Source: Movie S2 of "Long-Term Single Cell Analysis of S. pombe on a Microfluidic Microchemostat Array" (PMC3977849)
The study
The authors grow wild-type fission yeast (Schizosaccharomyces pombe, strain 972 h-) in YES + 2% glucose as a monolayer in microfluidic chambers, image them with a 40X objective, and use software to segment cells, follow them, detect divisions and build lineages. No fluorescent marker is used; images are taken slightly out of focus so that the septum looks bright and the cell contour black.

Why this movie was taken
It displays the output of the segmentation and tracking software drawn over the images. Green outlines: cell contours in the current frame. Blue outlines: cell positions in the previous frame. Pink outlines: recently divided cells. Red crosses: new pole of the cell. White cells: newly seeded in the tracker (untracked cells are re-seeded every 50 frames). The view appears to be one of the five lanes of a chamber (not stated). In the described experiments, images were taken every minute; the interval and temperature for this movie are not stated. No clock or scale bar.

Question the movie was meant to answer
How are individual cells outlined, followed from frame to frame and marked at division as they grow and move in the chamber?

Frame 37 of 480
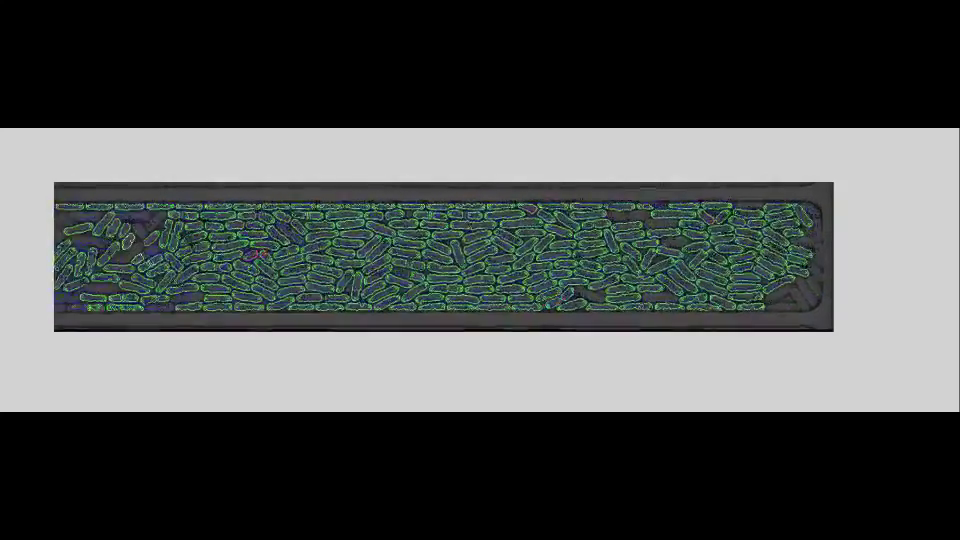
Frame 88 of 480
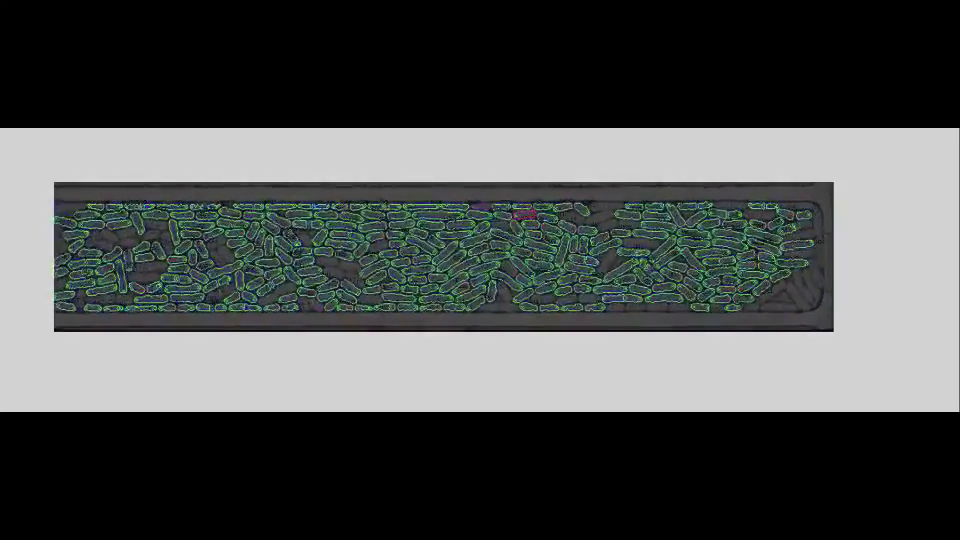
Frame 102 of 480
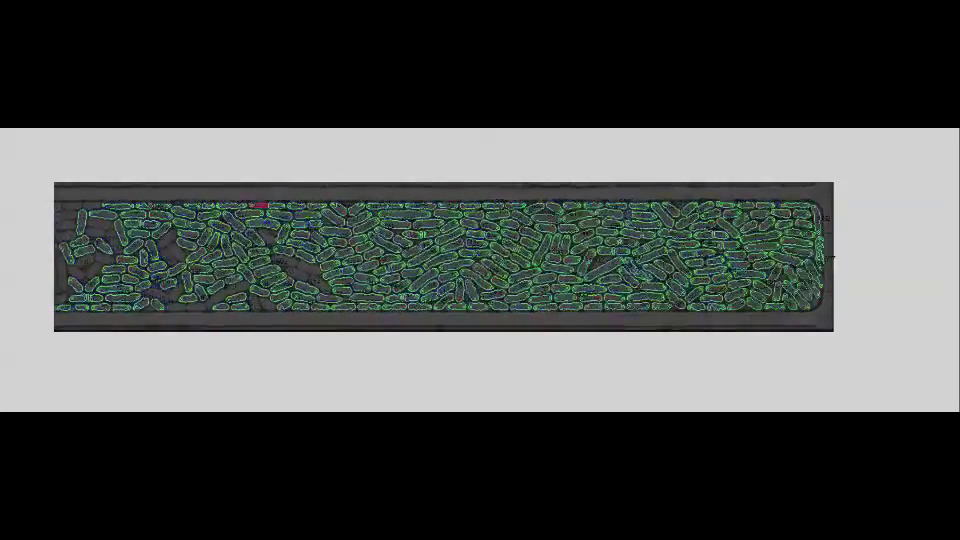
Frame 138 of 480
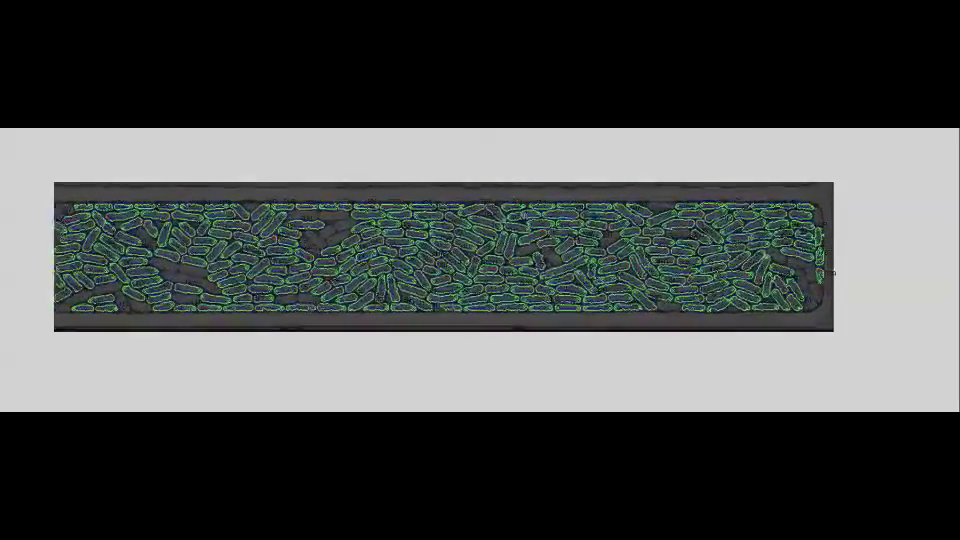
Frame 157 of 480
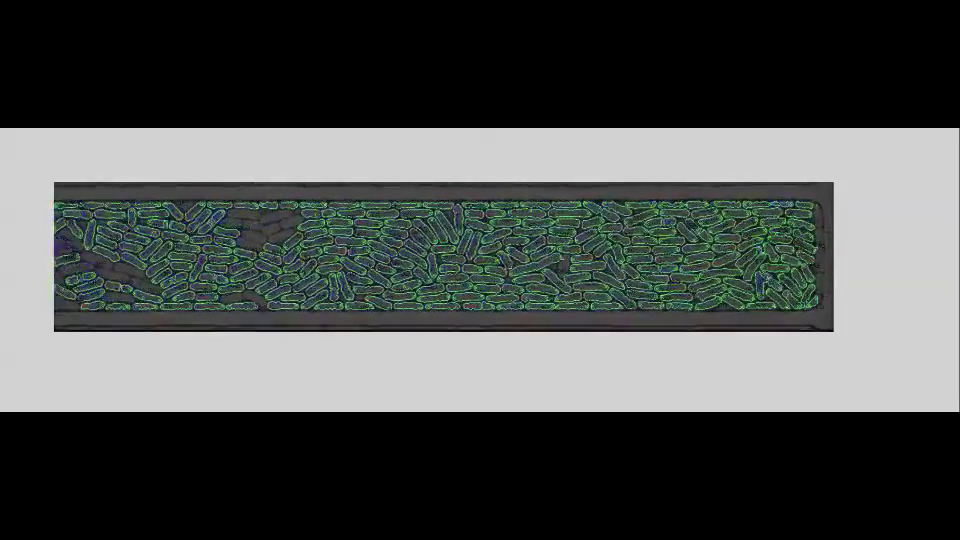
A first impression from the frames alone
Regular expansion steps followed by several slow frames: a possible mechanical release and repacking cycle. Seen, according to the notes: about every 20-21 frames the colony stretches by about 2.5% in one frame, in proportion to depth, then nearly pauses and climbs back to its usual pace over several frames. Inference: one long gap between images would give a jump but would not by itself slow several later frames; late images followed by a catch-up could. A compressed colony that expands when the chamber relaxes, then must regrow its lost compression before moving, explains both jump and gradual recovery. Established: elastomer chambers deform with pressure and packed growing cells store compressive stress. A periodic valve, pump or acquisition event remains possible, and the background mentions none.

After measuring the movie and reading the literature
Periodic colony jumps match the chip's washing cycle
About every 21 frames the packed yeast are abruptly spread toward the open end without the measured cells lengthening to match, most likely because of the chip's automatic 20-minute flush, and the colony then creeps slowly while its cells go on growing.

A fission-yeast colony growing in a dead-end lane should drift steadily toward the open end, faster the farther a cell lies from the sieve. Here that drift has a rhythm. Displacement against depth shows 23 sudden stretches between frames 16 and 473; all 22 intervals are 20 or 21 frames. They average 2.35% in one frame against an ordinary 0.49%, and the next three frames are slower than before the step in 22 of 23 cases. Frame 37 is weak, and one step is split over two frames. Lane walls stay put. The first reader's observation holds.

What cannot be tested comes first: the movie has no clock or valve log, and chamber height is invisible. The only other movie does not repeat the pattern. It has a shared cycle near 11 minutes, sampled every third frame, with slowing or contraction and then rebound.

Still, the source offers an ordinary cause. Medium channels were purged every 20 minutes by raising flow with the top feeding lines closed; Fig. S4 draws a 56 s valve sequence. Images were about a minute apart. Independently, colony strain of 0.512% per frame and the reported 128-129 minute doubling imply about 0.95 min per frame, a cycle near 20 minutes (assumes the same temperature). I judge the wash about 88% likely as trigger, by inference.

An imaging pause alone does not fit. It should lengthen cells as much as the colony. Over the step, 310 matched cells lengthened 0.05% (95% CI -0.61 to 0.64) while the colony stretched 2.29%; cells fell short in 20 of 22 steps. The same method detects 3.10% over five ordinary frames. Afterwards cells lengthened 3.31% while the colony stretched 1.51%, cells exceeding colony in 16 of 22 cycles. The simplest account is that packing is loosened and growth refills it. That refilling is inferred: neighbour spacing gave mixed results, measured width changed without explanation, and only about a quarter of detected cells could be matched.

So the reader's interpretation is partly supported: the step looks mechanical, and growth appears to take up the slack. The trigger is most likely the device. Whether flow pushes cells or the ceiling lifts and releases compression is open; in other PDMS chambers height does rise with hydraulic pressure.

The paper has a tracker for large displacements (Fig. 2D), but none of the opened figures (1-5, S1-S4) plots this cycle. The use is practical: motion near a purge should not be read as growth rate. As biology it is ordinary.

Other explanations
1. Imaging gap plus catch-up as the main cause: about 4%. It predicts cells lengthening by about 2.3% over the step; measured 0.05% (-0.61 to 0.64), or 0.61% (-0.19 to 1.30) over two frames, with 20 of 22 steps below the colony. After the step cells grow at ordinary pace. A delay of about one frame from the 56 s wash is possible (balance leftover 0.44%), but the cell-length data do not show it.
2. Stage, focus, scaling or spliced frames: under 2%. Lane walls and width do not jump; the only near-repeat is frame 3.
3. Overlay artefact: under 2% for the displacement, as cells visibly move. It may explain the width change below.
4. Spontaneous jamming and release by growth pressure: about 4%. Clock-like intervals (22 of 22) argue against it; Movie S1's different rhythm leaves some room.
5. Chamber relaxation releasing stored compression (first reader): possible as the mechanism within the wash (about 40-50%). No sideways wall movement was seen; ceiling height is untested.

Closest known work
PMC3977849 (source, opened): same device, describes the periodic purge and a tracker for large displacement; does not connect or quantify them.
PMC6624017 (opened, passages; nearest other): yeast monolayers in long dead-end chambers with growth-set, depth-dependent velocity; constant flow, and no periodic jumps in the passages read.
PMC11809470 (opened, passages): S. cerevisiae under growth-induced pressure deform elastic PDMS chambers, and chamber height rises with hydraulic pressure; no periodic wash.
PMC6274506 (abstract only): PDMS channels bulge under flow; no cells.
Left as new: only the measured step, recovery and cell-length mismatch in one lane, a device effect.

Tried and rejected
Against or weakening my reading:
- Movie S1 does not show the 20-min jump.
- Frame 37 is a weak step; 2 of 22 steps and 6 of 22 slow phases go against the cell-length pattern; single ordinary frames also lean below the colony, 15 of 22.
- Only about 25-37% of detected cells match and not all cells are detected (about 54 per frame), so selection is possible.
- In the 5-frame control, cells lengthen more than the colony (3.10 against 2.52%), so the absolute rates carry a bias.
- Measured width falls 1.3 ± 0.4% over the step and rises 1.5 ± 0.4% in +1 to +6. The first may be overlay; the second is unexplained and could mean a real change of cell shape.
- Neighbour spacing over the step 1.8 ± 0.6% (38 pairs) fits loosening; in +1 to +4 it is 0.00 ± 0.47%, but in +1 to +6 it is 1.9 ± 0.7% (27 pairs), which does not show refilling. Gap closure is thus not shown directly.
- Dark-gap fraction in S1 shows no clear cycle.
Failed: two scripts out of memory; first segmentation matched 1-2 cells per pair. Seven literature searches gave no closer case.

